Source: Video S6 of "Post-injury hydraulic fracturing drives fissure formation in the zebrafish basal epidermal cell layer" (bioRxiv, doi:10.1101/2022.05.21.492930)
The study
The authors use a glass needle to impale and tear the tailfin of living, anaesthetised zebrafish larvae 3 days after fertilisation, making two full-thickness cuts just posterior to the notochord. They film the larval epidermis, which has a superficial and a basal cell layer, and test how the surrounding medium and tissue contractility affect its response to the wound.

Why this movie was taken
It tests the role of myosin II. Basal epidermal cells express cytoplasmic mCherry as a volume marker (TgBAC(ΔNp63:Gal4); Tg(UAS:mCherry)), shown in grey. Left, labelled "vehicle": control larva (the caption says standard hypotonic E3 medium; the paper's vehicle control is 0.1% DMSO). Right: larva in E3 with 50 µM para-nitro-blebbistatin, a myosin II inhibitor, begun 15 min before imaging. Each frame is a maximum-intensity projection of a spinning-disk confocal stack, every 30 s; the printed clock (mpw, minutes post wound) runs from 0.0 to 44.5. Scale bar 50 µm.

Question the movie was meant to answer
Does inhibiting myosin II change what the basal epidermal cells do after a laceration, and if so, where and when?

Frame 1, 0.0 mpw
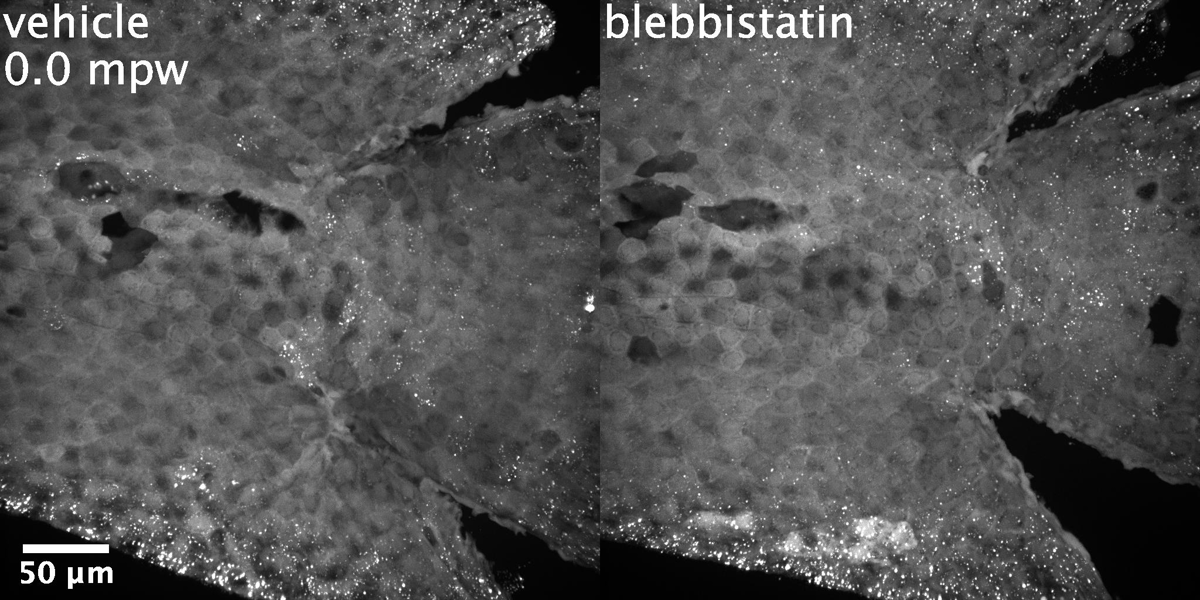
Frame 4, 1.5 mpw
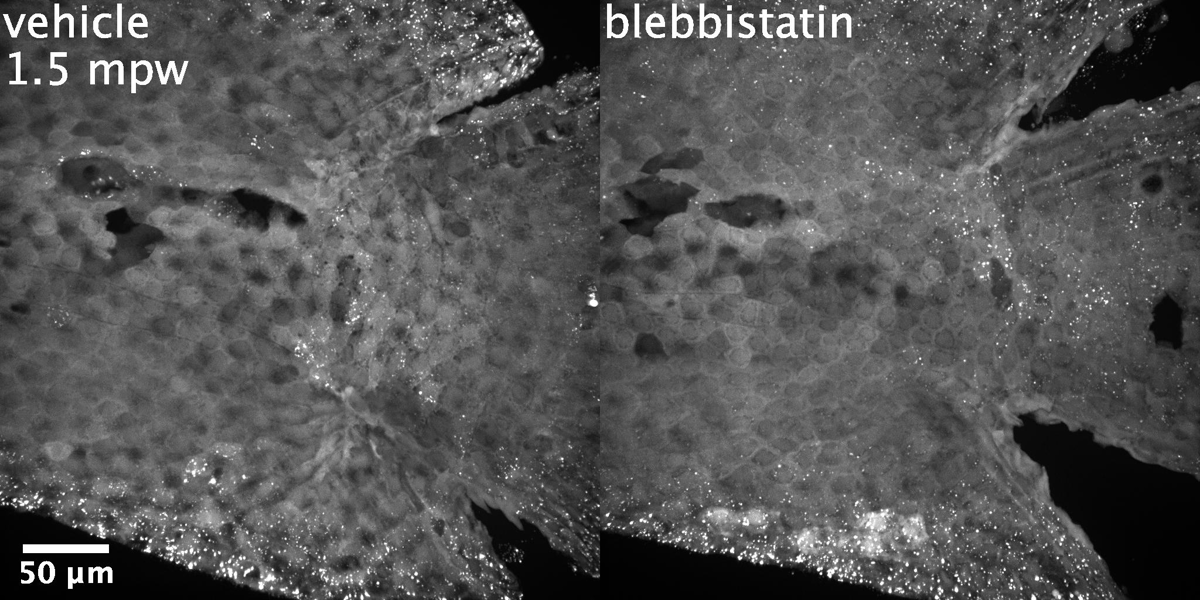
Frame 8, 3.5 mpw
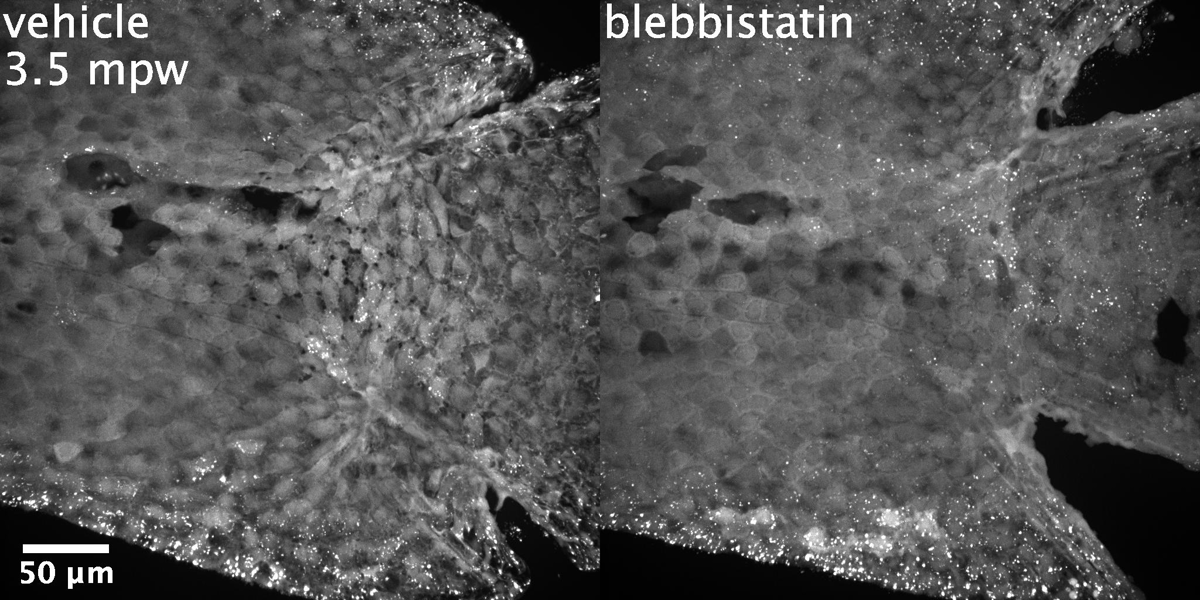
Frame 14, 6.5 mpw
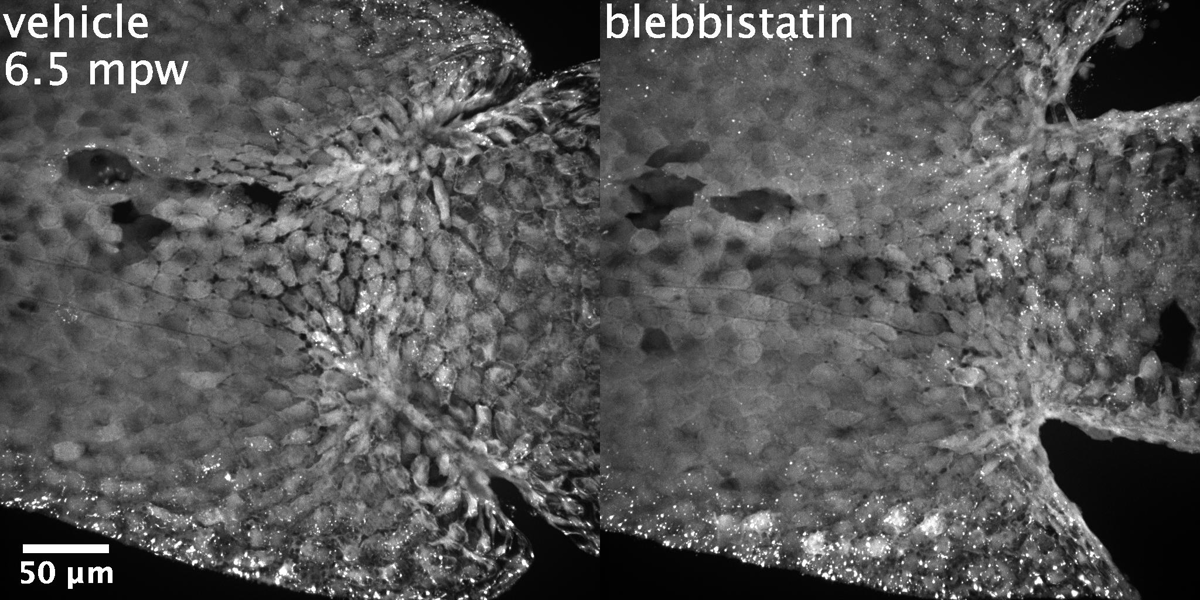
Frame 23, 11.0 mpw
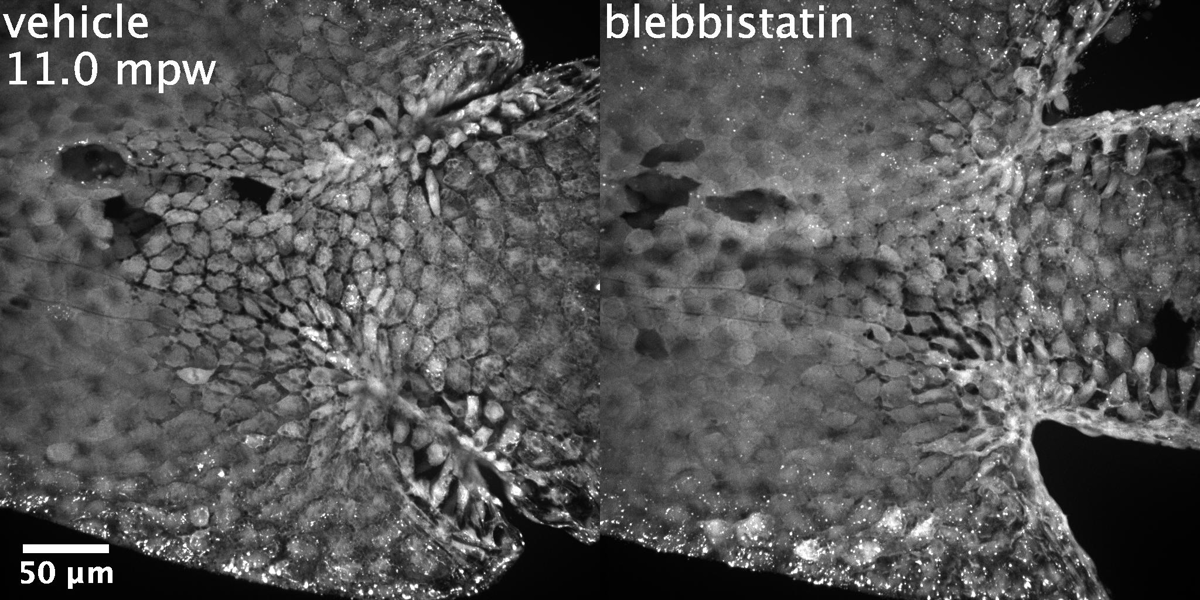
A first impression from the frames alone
Distant ventral-margin cells compact at the same time as wound-adjacent cells in the treated larva. At 0.0-3.5 mpw the punctate bright areas are broad, flat patches. By 5.0-6.5 mpw they have broken into separate compact bodies that persist to the end. They lie roughly 90 to nearly 200 µm from the cut, without wide clefts like those near the wound. This coincides with cells near the cuts resolving into bodies (4.5-5.0 mpw). Inference: under inhibition cell compaction may travel farther than visible border opening, so the roughly 90 µm limit may apply to clefts, or to the midline, and not to the whole response. A fast osmotic or calcium signal, or entry along the fin fold, could do this.

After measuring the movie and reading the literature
Fin-edge cells round up without myosin II too
In the one drug-treated fish, three of six unusually bright skin cells near the lower fin edge, about 80-110 micrometres from the tear, lost their bright rims and became round bodies 3-5 minutes after wounding; two untreated fish show a similar change there, so the drug does not appear to extend the response.

The first reader saw bright patches near the ventral fin margin of the blebbistatin larva break into bodies between 3.5 and 8.5 minutes, and proposed that cell compaction outruns visible clefts when myosin II is inhibited. What that claim needs most, cell height, dextran and a second treated larva, is not available here.

The pixels bear out the observation for part of the patch. The patches are six mosaic-bright basal cells, followed through 90 frames. In three of six, 83-107 um from the nearest cut edge, rim-to-core brightness falls from 0.27-0.45 to 0.12-0.22, with half-times of 3.5-5.0 minutes. The other three, 138-178 um away, fail this test, and two of the six grew in area. Only the saddle between the first two cells and the area of one support a reach near 200 um. The row lengthens by about 8%, so cells are not crowded along it. Punctum sharpness is steady, arguing against a focal jump. One pair slides apart, so its separation is partly displacement, perhaps of opposite fin faces.

The interpretation fails on the controls. Cell-scale texture in the posterior ventral fin rises to similar values in the treated larva and in two of two E3 controls, mostly earlier in the controls, and in the vehicle it rises farther forward than in the treated larva. Images show control margin cells becoming bumpy and then fissured. The isotonic larva changes less in most bins but rises in its last two, where the fin folds. The same measure recovers the anterior wave in the vehicle midline, from 3 to 15.5 minutes, so it can detect propagation. Against me, treated midline texture also rises by half or more beyond the obvious clefts. Fine gaps appear beside the posterior bright cells by frames 14-18, so 'no clefts' is too strong.

The best account is ordinary fluid-gap opening made conspicuous by bright cells (0.7, inferred). The source shows gaps by 2 minutes in electron micrographs and dextran in treated tails at 3 minutes. Swelling of basal clusters after hyposmotic wounding is published in PMC7721437. Whether rims retract, thin or are masked by swelling cannot be told from a maximum projection.

The source prints this larva in Fig. 5C, with the patches visible at 0 and 6 minutes but undiscussed in the text I read; its measured box follows the midline. What is left is modest: margin cells in one treated larva change about as in two controls. That agrees with the authors' statement that myosin II is not strictly required for fissures.

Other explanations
1. Compaction outruns clefts because myosin II is inhibited: 0.05. For: B1-B2 saddle falls at 160-180 um; treated midline texture rises x1.5-1.6 in bins from 150 px. Against: both E3 controls respond in the fin, vehicle farther forward; B1-B3 fail the rim test.
2. Projection or focus as main cause: 0.13. For: a maximum projection superimposes both fin faces, and B4-B5 slide apart by about 5 um, perhaps on opposite faces. Against: steady puncta; B5-B6 separates at constant spacing with rim loss in each cell.
3. Hypotonic swelling or rounding of cell bodies: 0.1 as main cause, and a likely contributor. For: published 50% swelling after hyposmotic wounding. Against: that swelling declines over 15 min, whereas bodies persist to 44.5 mpw.
4. Calcium or ATP signal, or entry along the fin fold: untestable here, 0.02.
5. Crowding along the row: rejected, the row lengthens; crowding across the row was not measured.

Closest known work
Nearest: source preprint 10.1101/2022.05.21.492930 (opened): same larva and process; it quantifies dark midline clefts, not rim loss at the margin. PMC7721437 (opened in passages): basal clusters within about 250 um of the tailfin swell about 50% after hyposmotic wounding and shrink over 15 min, little in isosmotic media; same tissue, distance and osmotic dependence, no blebbistatin margin comparison in the passages read. Abstracts only: PMC12916771 (osmotic wound signal about 50 um/s, vascular readout), PMC3629559 (Drosophila calcium flash), PMC11361710 (keratinocyte migration after burns). Left as new: only the description that margin cells in one treated larva change about as in two controls.

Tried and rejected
Crowding along the row. Gross focus loss. RMS radius: no consistent fall, confounded by neighbours. Summed intensity as a height proxy: flat, not interpretable from a projection. Ventral wave speed: half-times differ by 0.5-1 min without order in posterior bins, so none is claimed; the same measure recovers the vehicle midline wave (3.0 to 15.5 mpw). Dorsal fin: treated gain x1.3-2.4 with unordered half-times (1-10 mpw), uninformative. Bins were fixed in the image; drift of up to about 30 px blurs them. First core/annulus script crashed, rerun in a check.

